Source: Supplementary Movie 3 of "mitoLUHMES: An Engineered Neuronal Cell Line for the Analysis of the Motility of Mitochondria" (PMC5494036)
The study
The authors engineered human mesencephalic LUHMES cells to make GFP and a mitochondrially targeted DsRed2. They differentiate them into post-mitotic neurons and film mitochondria in living neurites, with and without model neurotoxins.

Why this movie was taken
It is part of the basic description of mitochondrial behaviour in the new line; no toxin is mentioned for it. It shows a stretch of one neurite of a differentiated mitoLUHMES cell in a single panel. GFP (green) shows the neurite; mitochondrial DsRed2 (orange-red) marks mitochondria. In the paper's standard recordings GFP was captured only once, at the start, and later frames were DsRed2 only; whether that holds here is not stated. White arrows mark retrograde (towards the cell soma, upper left) and anterograde (towards the neurite extension, lower right). Live widefield fluorescence, 60x oil objective. The printed clock runs from about 6 s to 1795 s (about 30 min); the frame interval is not given for this movie. Scale bar 10 µm.

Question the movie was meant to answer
How do individual mitochondria in a neurite behave over time, in position, shape and number, and do they interact with one another?

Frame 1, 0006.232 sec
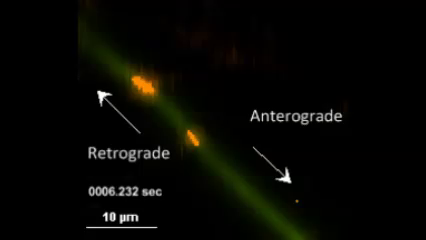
A differentiated LUHMES neuron, a post-mitotic human midbrain-type cell, has extended a neurite whose cytoplasm is filled by GFP, while matrix-targeted DsRed2 marks its mitochondria. In neurites generally, mitochondria supply ATP and buffer calcium far from the soma. Kinesin-1, coupled through Miro and TRAK/Milton adaptors, carries them along microtubules toward the plus ends, outward in axons, and dynein pulls them back. Docking proteins such as syntaphilin can hold them in place, and in many neurons most are stationary at any moment. Fusion (mitofusins outside, OPA1 inside) and Drp1-driven fission change their number and length. With no toxin mentioned, the movie probes this baseline: which mitochondria move, which way, and whether any meet and join or divide.

At the start, roughly 40 µm of unbranched neurite holds only two distinct mitochondria, sparse enough to follow individually. The one nearer the soma is about 4 µm long and thicker, so it could be one organelle or several packed below the resolution limit. About 10 µm farther out lies a slimmer one, just under 3 µm. Both lie along the neurite axis, as expected if they follow its microtubules. A single frame cannot show whether either is docked or moving, and DsRed2 reports neither membrane potential nor ATP output.

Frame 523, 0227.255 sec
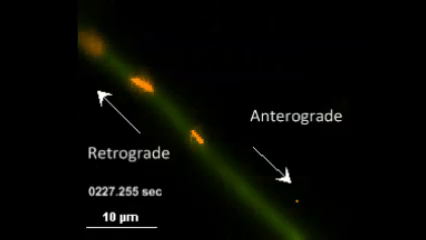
The neurite is carrying single mitochondria past two that barely move, so its pool splits into a held pair and mobile travellers. The two original mitochondria stay within about half a micrometre of their starting places for 221 s, which suggests docking, though the tether is not visible.

Two mitochondria run anterograde, probably on kinesin-1: one passes both residents between 24 and 67 s at about 1 µm/s, and a dim one follows between 73 and 90 s at about 1.4 µm/s. The outer resident's longer profile at 45 s is the first of these drawing level.

Three then run retrograde, as dynein would drive them. The first crosses the whole stretch between 113 and 132 s, reaching about 2.3 µm/s. The second waits near the distal edge from about 130 to 150 s, then runs in past both residents. It is abutting the inner one's soma side at 185 s, slows sharply and goes out of focus. The third covers the same path between 197 and 224 s, so the blurred signal near the soma at 227 s probably holds both.

Each resident returns to its former length after every pass, which argues against lasting fusion or fission.

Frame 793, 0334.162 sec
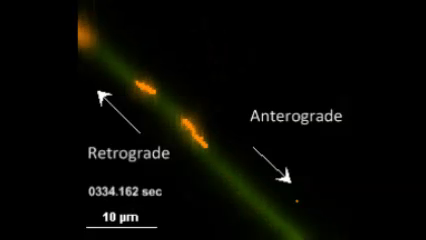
Traffic runs both ways along the neurite, and the inner resident briefly slips before it settles again. Between 233 and 239 s that resident slides about 1.5 µm toward the soma, compact at first, then creeps back to its old place by about 270 s. The outer resident does not follow, so this is not a shift of the whole neurite. A docked organelle tugged by dynein against an elastic tether would behave this way.

A mitochondrion then runs anterograde past both residents between 278 and 312 s at about 1 µm/s, probably on kinesin. It lies just somaward of the inner resident at 281 s and thickens the outer one at 298 s. About 10 µm beyond the outer resident, at 304-307 s, it crosses one coming the other way, and both keep their direction and relative brightness, so they most likely pass.

That retrograde mitochondrion slows from about 1 to 0.4 µm/s and reaches the outer resident by 323 s. A smaller one follows at about 2 µm/s and joins them by 332 s. The resident's doubled, slightly kinked profile at 334 s therefore probably holds three organelles. Fusion would require matrix continuity, which one shared marker cannot show. A blurred mitochondrion also arrives at the soma-side edge.

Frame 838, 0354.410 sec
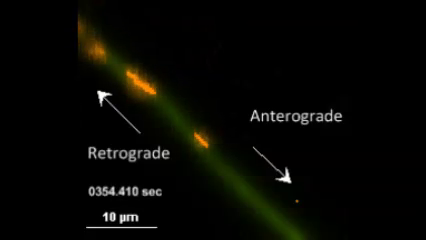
The neurite's retrograde mitochondria have cleared the outer resident, and at least one is now working its way past the inner one, so the doubled length at 334 s was an overlap in passing rather than lasting fusion. By 337 s the outer resident is back to its short form and a small mitochondrion lies about 3 µm nearer the soma. It reaches the inner resident's distal end by 340 s, at roughly 1 µm/s, which fits dynein. The other retrograde organelle has left too: extra signal already reaches the inner resident at 337 s and the soma-side edge by 343 s, so it probably ran ahead, one retrograde mitochondrion overtaking another.

Between 343 and 346 s the inner profile is short and thick, as if two lie side by side. It then lengthens to about 5 µm on the soma side only, advancing near 0.2 µm/s. The traveller has slowed, perhaps through crowding or brief tethering, and is emerging; stretching of a fused organelle remains possible.

Meanwhile the out-of-focus mitochondrion at the soma-side end creeps 2-3 µm anterograde, probably kinesin-driven, and closes on the pair.

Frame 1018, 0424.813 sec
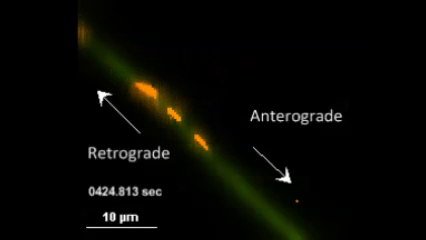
A mitochondrion travelling anterograde, probably on kinesin, has now worked its way past the inner resident. The retrograde body clears that resident's soma side by 357 s and meets the blurred anterograde one about 6 µm nearer the soma. They overlap at 360-363 s and then separate, and a dim body fades out at the soma-side edge by 377 s, most likely the retrograde one leaving. The other joins the inner resident: the pair forms one 5 µm profile at 377 s and a short, thick one at 388-403 s. It then extends distally at 413 s, and a 2.5 µm mitochondrion stands clear between the two residents by 425 s. The journey averages about 0.2 µm/s, slowest during contact, perhaps through crowding or brief tethering.

The two could have exchanged identities while they overlapped. Transient "kiss-and-run" fusion also remains possible, since one matrix marker cannot show content exchange. The outer resident stays put, consistent with docking. A fainter, out-of-focus body reaches the inner resident from the soma side by about 420 s, so a second anterograde mitochondrion is probably following, while another blurred one lingers at the soma-side edge.

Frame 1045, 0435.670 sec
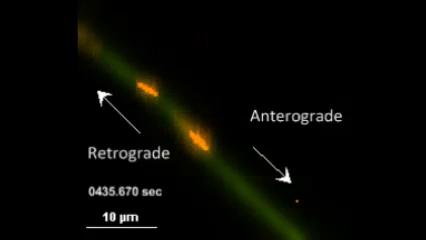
The mobile mitochondrion has continued anterograde and is now sliding alongside the outer resident, at a speed consistent with kinesin-driven transport. It covers about 0.9 µm in each of the first two steps (0.3-0.4 µm/s) and is almost touching the resident at 430 s. At 433 s the two form one profile about 5 µm long, and by 436 s this has shortened to just under 4 µm. Only the soma-side end moves, at roughly 0.5 µm/s, while the distal end stays fixed. The resident therefore holds its place while the traveller draws level, without slowing visibly on contact. Fusion cannot be excluded, but growing overlap explains the shortening more simply.

The inner resident becomes slimmer as a faint, out-of-focus body leaves its distal side and follows the traveller. Its thick profile at 425 s therefore probably included this second mitochondrion. Another blurred mitochondrion creeps in from the soma side, making the traffic mostly anterograde for now.

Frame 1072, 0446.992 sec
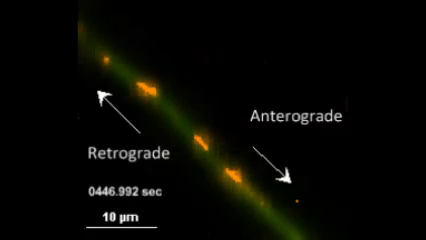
The mobile mitochondrion has passed the outer resident and pulled clear, so these two did not stay fused. The shared profile grows only distally, becomes a two-part chain nearly 6 µm long at 444 s, and by 447 s resolves into two mitochondria each just under 3 µm, separated by about 3.5 µm. The resident keeps its place and the length it had at the start, which again favours docking. The leading end advances at only 0.2-0.3 µm/s during overlap, then reaches about 1.2 µm/s once clear, well within kinesin's range. Crowding, brief tethering or transient fusion could explain this release-like acceleration.

The faint follower has vanished from behind the resident, and a similar out-of-focus body now runs ahead of the traveller. It probably overtook during overlap, but focus changes could have exchanged the two identities.

At the soma side, a small mitochondrion comes into focus after a net anterograde advance. The inner resident stays put, its slightly thicker distal end unexplained.

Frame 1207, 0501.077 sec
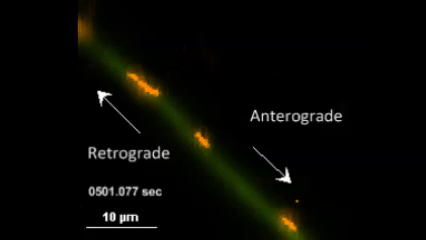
The neurite's anterograde pair has left along the distal neurite, while a new mobile mitochondrion reaches the inner resident from the soma side. The dim leading body runs out past the distal edge by 456 s, at well over 1 µm/s. The larger traveller averages only about 0.3 µm/s over that time, nearly halting at 450-453 s, then about 0.7 µm/s, and is gone by 481 s. Its uneven pace well clear of the residents suggests kinesin-driven runs broken by pauses, so its burst at 447 s need not have been release from contact, as I suggested.

The small soma-side mitochondrion dithers within about 1-2 µm until 484 s, perhaps from weak microtubule engagement or alternating motors. It then advances at roughly 0.3 µm/s, and by 501 s the inner resident's profile has grown from 3.3 to 5.5 µm, only on that side. End-to-end contact explains this; fusion is unproven.

By 501 s a mitochondrion just under 3 µm long has entered from the distal side, probably on dynein: either the traveller returning or a newcomer. Both residents hold their places.

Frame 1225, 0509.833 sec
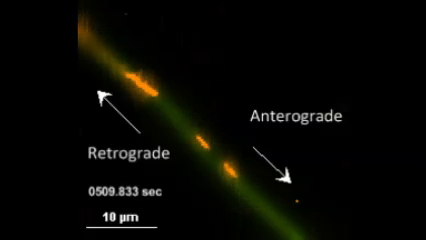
The neurite is sending its distal mitochondrion toward the soma in a fast, sustained run, probably driven by dynein. It covers about 11 µm in 9 s, starting near 0.7 µm/s and reaching roughly 1.5 µm/s, fast but below the 2 µm/s of the quickest earlier retrograde runs. By 510 s it lies only about 3 µm from the outer resident, which stays put. Full engagement of more dynein, or loss of opposing kinesin pull, could explain the acceleration. Whether this is the earlier traveller returning remains open.

At the inner resident, the small mitochondrion separates by nearly 2 µm toward the soma at 504 s, leaving the resident about 3 µm long. It then returns, and by 510 s they again form one 5.5 µm profile. The quick separation favours end-to-end contact over stable fusion at 501 s, although brief fusion is not excluded. Its reversal suggests that opposing motors still alternate, as in its earlier dithering. A diffuse DsRed2 haze now reaches the pair from the soma side, probably another out-of-focus mitochondrion approaching.

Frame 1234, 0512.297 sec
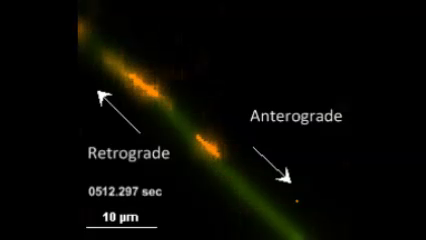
The neurite's retrograde mitochondrion has now reached the outer resident and begun sliding alongside it without visibly slowing. Its distal end advances about 3.8 µm in 2.5 s, roughly 1.5 µm/s, so the probably dynein-driven run continues. The two form one profile about 4.5 µm long, shorter than their summed lengths and thicker distally. Because the resident's soma-side end stays fixed, partial overlap explains this more simply than fusion, and the resident again appears docked.

At the inner pair, the soma-side end shifts about 0.6 µm anterograde while the distal end holds, so the small mitochondrion is probably starting to overlap the resident. The soma-side haze has resolved into an out-of-focus body next to the pair and another near the soma-side edge, which supports an approaching mitochondrion and suggests more than one. A faint extension of about 2.5 µm also appears beyond the resident's distal end, perhaps an out-of-focus mitochondrion emerging after passing at another depth, though its direction is not yet readable.

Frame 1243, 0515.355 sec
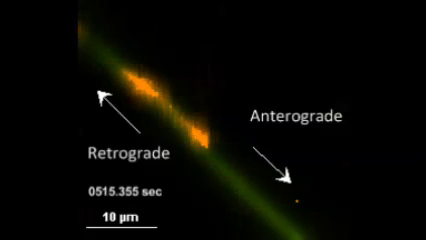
The neurite's retrograde mitochondrion is now emerging on the soma side of the outer resident, while another mitochondrion probably merges into the crowd at the inner one. In 3 s the outer profile's distal end recedes about 2 µm, back to roughly where the resident alone would end. Its soma-side end advances about 1.7 µm beyond the resident's former limit, as expected if a dynein-driven traveller slides past a docked organelle. Whether the traveller slows depends on whether the dim signal ahead is its own blurred front.

At the inner group, the out-of-focus body on the soma side is gone and the bright profile grows about 1 µm that way and thickens, while its distal end holds. The body has probably come alongside and into focus, though retreat of the small mitochondrion could contribute. The faint distal extension now bridges the roughly 6 µm between the groups. It could be an anterograde mitochondrion meeting the retrograde one, or a single long, blurred one; a thin matrix connection is unproven.

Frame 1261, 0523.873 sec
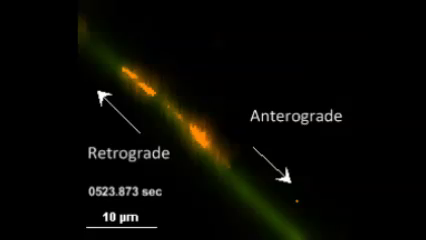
The neurite's retrograde mitochondrion has now probably passed the inner resident too, completing a sustained, dynein-like run past both. Its trailing end recedes from the gap at about 1.6 µm/s, through a thick overlap with the inner resident at 521 s. By 524 s a 2.7 µm mitochondrion sits just clear on the soma side and the resident is slim and about 3 µm long again. That fits a steady traveller passing docked organelles, without visible slowing or lasting fusion.

Anterograde traffic crosses it. By 518 s the inner group has lost about 2.7 µm from its soma side, so the small mitochondrion there probably slid distally rather than retreating. A short body then appears near the outer resident, and by 524 s that resident is thicker, with faint signal reaching about 4 µm beyond it. Kinesin-driven mitochondria have probably drawn alongside and begun to pass, supporting the anterograde reading of the faint bridge. Identities could still have exchanged during contact.

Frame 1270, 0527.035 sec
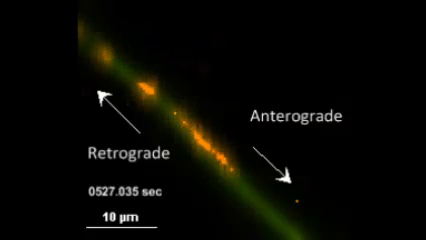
The neurite has now separated its opposing traffic: the retrograde mitochondrion leaves the inner resident behind while at least one anterograde mitochondrion works past the outer one. The retrograde organelle shifts about 4 µm toward the soma in 3.2 s (roughly 1.3 µm/s) and turns diffuse, probably by moving out of focus, so its dynein-like run continues well beyond both residents. The inner resident keeps its place and length, again consistent with docking and against lasting fusion.

The thick outer profile has become a chain: a slimmer body at the resident's site, then a roughly 2.5 µm body joined distally by a thin bridge. A kinesin-driven mitochondrion sliding out of overlap explains both the thinning and the extension, at up to about 1 µm/s. However, faint signal already lay there, so part of this body may simply have come into focus. The bridge does not prove a shared matrix, and fission is unproven.

Behind the outer resident, a dim, thin mitochondrion is left between the two residents. Its soma-side edge recedes by 1-2 µm, too little to tell slow movement from a change of focus.

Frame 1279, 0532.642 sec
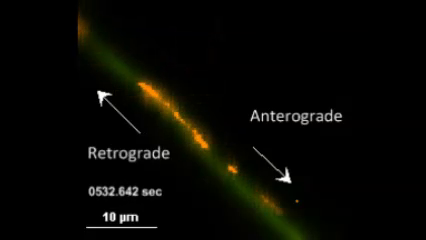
The neurite is clearing its distal traffic while a thin chain of mitochondria forms between its two residents, which both hold their places. The body beyond the outer resident breaks contact by 529 s, moving roughly 2 µm anterograde (about 0.9 µm/s), so that contact was not lasting fusion. By 533 s a compact body about 1.5 µm long remains there, and a blurred one lies some 7 µm ahead. Two overlapping mitochondria probably separated, with one pausing as the other ran on at up to about 2 µm/s on kinesin. Fission, or a newcomer entering from the distal side, remains possible.

The retrograde organelle reaches the soma-side edge and has largely left.

The dim mitochondrion between the residents keeps its soma-side end fixed until 529 s. By 533 s signal extends from the inner resident's distal end to meet it, closing a gap of about 2 µm. Nothing is seen approaching from the soma side, so a blurred organelle probably moved somaward or came into focus. A shared matrix is unproven.

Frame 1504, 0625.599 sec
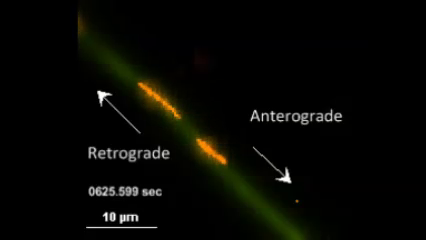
The neurite's two residents and the thin mitochondrion between them form a nearly continuous chain about 13-14 µm long, which then parts abruptly into two longer mitochondria. Faint breaks shift along the chain from moment to moment and never deepen, so a fused organelle and a row of abutting ones look alike. Near 623 s a clear gap opens within about 3 s, roughly 8 µm from the fixed soma-side end, and it is over 3 µm wide by 626 s.

The inner part is now about 7 µm long, more than twice the inner resident's earlier length. That resident has therefore either fused with part of the thin mitochondrion or lies end to end with it. The distal edge of the gap moves anterograde while the outer profile thickens, so a mobile piece, perhaps kinesin-driven, probably slides over the outer resident. Drp1-driven fission of the thin mitochondrion could explain the sudden break, but two separate organelles pulling apart could too.

The compact mitochondrion beyond them shuttles 2-3 µm, touching the chain around 550-567 and 583-603 s and separating in between, probably through alternating motors. By 620 s it overlaps the chain's distal end again. The blurred distal body had run out anterograde by about 536 s.

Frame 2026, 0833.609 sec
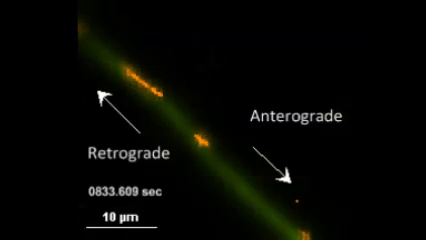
The neurite's long inner mitochondrion now moves as one unit, the strongest sign so far that it is a single fused organelle. Between 783 and 797 s both its ends shift about 4 µm toward the soma, near 0.3 µm/s, while its length stays close to 7 µm; then it holds still again. A docked organelle briefly released to dynein would do this. The stretch it gained during the chain stage travels with it, as expected after fusion, although a tight tether between two organelles would look the same.

The outer segment comes apart instead. The compact mitochondrion runs anterograde from its distal end at 628-637 s (about 1 µm/s), then lingers out of contact. At 673 s a mitochondrion about 3.5 µm long slides out of the segment's distal half and leaves at about 1.1 µm/s by 687 s. A 2.5 µm profile remains at the outer resident's old site, so the resident had been overlapped rather than released.

Two mitochondria then pass both residents retrograde. A small one thickens the inner profile at 693-698 s and is gone by 704 s; another crosses between 735 and 766 s, averaging about 1.2 µm/s. Neither leaves a lasting change. Another appears at the distal edge by 834 s and barely moves.

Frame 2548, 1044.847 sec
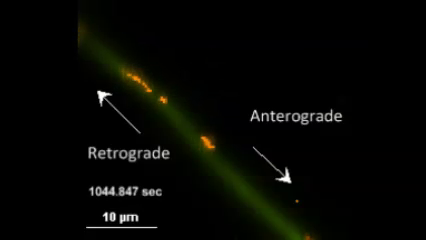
The neurite's long inner mitochondrion loses its distal tip, but another mitochondrion is probably sliding out of the same profile, so fission is possible rather than clear. The profile is continuous until 887 s. At 890 s a gap of about 1 µm leaves a fragment roughly 1 µm long where the tip was, with no newcomer beside it. Over the same seconds a bright patch shifts somaward through the remaining body, at about 0.25 µm/s. It lingers as a blurred bulge at the soma-side end until 938 s and leaves retrograde by about 966 s, probably on dynein. If that patch was an overlapping mitochondrion, its departure may only have uncovered an existing boundary. If it was part of the same organelle, Drp1, often acting at ER contacts, may have cut it twice. In other mammalian cells small tip fragments often go for degradation, but DsRed2 cannot show that here.

The fragment does not run off. It edges about 1 µm outward by 978 s, jumps back nearly as far by 983 s, when the gap partly fills, and moves out again after 1028 s. An invisibly thin link, renewed contact or loose docking could explain the recoil. The outer resident ends roughly 1 µm farther anterograde. Nothing else runs through, so this is a quiet spell.

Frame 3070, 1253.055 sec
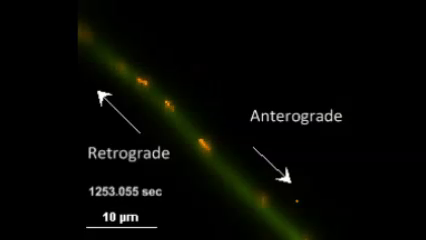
The neurite moves several mitochondria anterograde past its inner resident and the fragment, and both are changed afterwards. At 1048-1062 s a small mitochondrion leaves the space between them and runs past the outer resident at about 1.2 µm/s, while the inner resident's distal end recedes about 1 µm. It could be a piece cut off or an organelle that lay alongside.

A blurred mitochondrion enters from the soma side at 1115 s, reaches the inner resident by about 1130 s and stays against it for some 50 s. From 1185 s it runs past the fragment and the outer resident at 1.1-1.3 µm/s, probably on kinesin, and is near the distal edge by 1214 s. Both sites return to separate small profiles, arguing against lasting fusion. It lingers there; after 1234 s a dimmer body heads back toward the soma, probably the same organelle reversing.

As the traveller leaves, the inner resident is only about 2 µm long, with a faint body 4 µm behind it. Fission is possible, but its soma-side half had blurred before the traveller arrived, so tilting out of focus fits too.

At 1236 s another mitochondrion comes anterograde through the inner resident and meets the fragment by 1248 s. By 1253 s they lie nearly 2 µm farther out together, so the fragment has really moved, perhaps carried along.

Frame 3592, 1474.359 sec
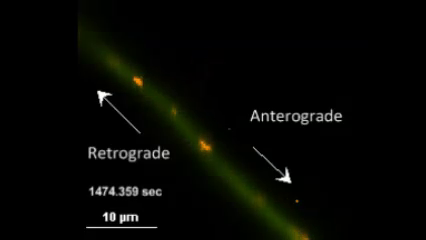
The neurite keeps its residents in place while fast retrograde mitochondria run through. The anterograde visitor first leaves the fragment behind, reaching the outer resident by 1259 s. The fragment stays about 3 µm beyond its old place, its first lasting displacement.

Three mitochondria then cross the stretch toward the soma, as dynein would drive them: at 1279-1299 s (about 1.8 µm/s), 1304-1321 s (about 1.9 µm/s) and 1454-1478 s (about 1.3 µm/s). The swollen profile at the fragment's site at 1290 s is the first one passing. Each organelle it overlapped is back to its own form within a few seconds, which argues against lasting fusion. After the second pass the fragment lies another 1 µm outward, then drifts back slightly and dims, as if weakly held or leaving focus.

Beyond the outer resident, an out-of-focus mitochondrion moves about 7 µm somaward, lies close against the resident's distal side around 1340 s, backs off and lingers, and by 1474 s is near its start. Dynein and kinesin probably alternate on it. Between about 1350 and 1440 s nothing runs through.

The faint body behind the inner resident stays separate, so whatever split that profile has not been reversed. Another mitochondrion appears at the distal edge, probably entering retrograde.

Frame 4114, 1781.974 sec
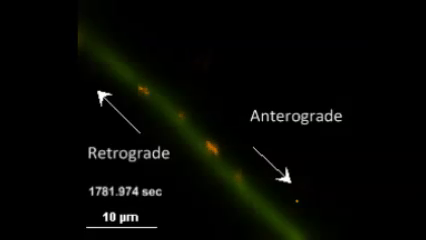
The neurite keeps its three long-term mitochondria (two residents and the small fragment) while visitors pass, mostly toward the soma. About five retrograde passages occur: two between 1495 and 1551 s, one at 1607-1632 s that halts on the fragment for about 8 s, and two at 1649-1665 and 1669-1681 s. They account for the body beside the fragment at 1524 s, the spot at 1624 s and the swollen fragment at 1677 s. Each profile soon recovers, which favours passing over lasting fusion, though brief content exchange remains unreadable. One small mitochondrion instead shuttles: it goes from the outer resident to the fragment and back out past the resident between 1548 and 1582 s, then returns, as expected if opposing motors alternate. Its passage lengthens the outer resident at 1575 s.

The faint body behind the inner resident leaves retrograde between 1548 and 1571 s, as the second retrograde visitor reaches it, so that pair never visibly rejoined.

Distally, the blurred mitochondrion creeps somaward at only 0.02-0.04 µm/s. The bright one at the edge moves in at 1619 s, dithers for about 30 s, then runs retrograde; it is probably the last of the five.

The three long-term mitochondria end about 1 µm farther anterograde together, suggesting neurite or stage drift rather than transport.

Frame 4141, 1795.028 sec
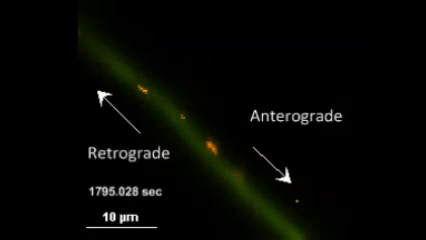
The neurite ends in a quiet spell: over these 13 s, its two residents, the fragment and the blurred mitochondrion beyond them all keep their places, with no clear run, contact or division. The slow somaward creep of that distal mitochondrion is not detectable here, as expected over so short a time. The inner resident, a compact spot at 1786 s, is again a slim profile nearly 2 µm long. Its sharpening argues that its dimming was partly focus. The outer resident has also lost about half its DsRed2 signal since the start without leaving its site, so bleaching probably contributes.

Across 30 min, this neurite kept a small, largely stationary set, probably docked, while others passed in both directions at up to about 2 µm/s, with pauses and reversals fitting kinesin and dynein. Most contacts resolved into separate organelles. The best fusion candidate is the long inner mitochondrion that shifted 4 µm as one unit near 790 s; the best fission candidates are the chain's sudden break near 623 s and the tip separation at 890 s. None is proven, because one matrix marker cannot show content mixing.

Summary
This neurite of a differentiated LUHMES neuron keeps a few mitochondria in place while others stream past both ways. In neurons generally, kinesin-1 drives anterograde and dynein retrograde runs along microtubules, while docking proteins hold stationary organelles; in a reconstituted system syntaphilin stalls both motors (PMC10011603). The motors and tethers are not visible here.

Two mitochondria about 10 µm apart (6 s) acted as residents. Single mitochondria passed both of them repeatedly: anterograde at 24-67, 73-90 and 278-312 s, and retrograde at 113-132, 157-188, 197-224 and 501-530 s, at about 1-2 µm/s. From 533 s mitochondria formed a chain that parted suddenly near 623 s, leaving the inner resident about 7 µm long. That long mitochondrion shifted 4 µm toward the soma as one unit at 783-797 s. A tip fragment separated at 890 s. Traffic was sparse from about 830 to 1045 s, but fast runs returned and continued until about 1680 s. By 1795 s both residents and the fragment remained, with the inner resident under 2 µm long.

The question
Partly answered. Position is the clearest part: residents stay near their sites for minutes, with rare slips (233-270 and 783-797 s), while others run, pause and reverse in both directions. Interaction is clear as contact and passing: profiles lengthen or thicken, then resolve into separate organelles (for example 298-312, 433-447 and 1282-1299 s). Shape and number are less certain, because overlap and focus mimic both. The best fusion candidate is the long inner mitochondrion, which kept its length while moving. The chain's break near 623 s and the tip separation at 890 s are the best fission candidates, the latter weakened because another organelle seemed to slide out of the same profile. One matrix marker cannot prove either, and identities are often lost during contact.

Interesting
First, most travellers in either direction passed residents without slowing, but a few stalled against one, for about 35-50 s, before running on (377-413 and 1130-1183 s). Crowding, tethering or transient fusion could cause this. In fly axons most observed fusion and fission events joined a stationary and a moving mitochondrion (PMC4705540). Confidence is moderate for the stalls, low for cause. Photoactivated matrix GFP, in cells without cytosolic GFP, would show content exchange.

Second, the inner resident and the stretch it gained moved together. Shared membranes explain this simply, but a tether between organelles could too. Confidence is moderate. Photobleaching one end and watching the other would test it.

Third, retrograde runs were often faster (about 1.1-2 µm/s) than anterograde ones (mostly about 1-1.5 µm/s), in line with the authors' report of 2.7 µm/s retrograde in another recording of this line. Dynein teams or smaller cargo could explain it. Confidence is low: few runs, one neurite.

Finally, the inner resident shrank to under 2 µm while the DsRed2 signal fell. Departures, focus, bleaching or light damage could all contribute. Z-stacks, an outer-membrane marker and lower light doses would separate these.

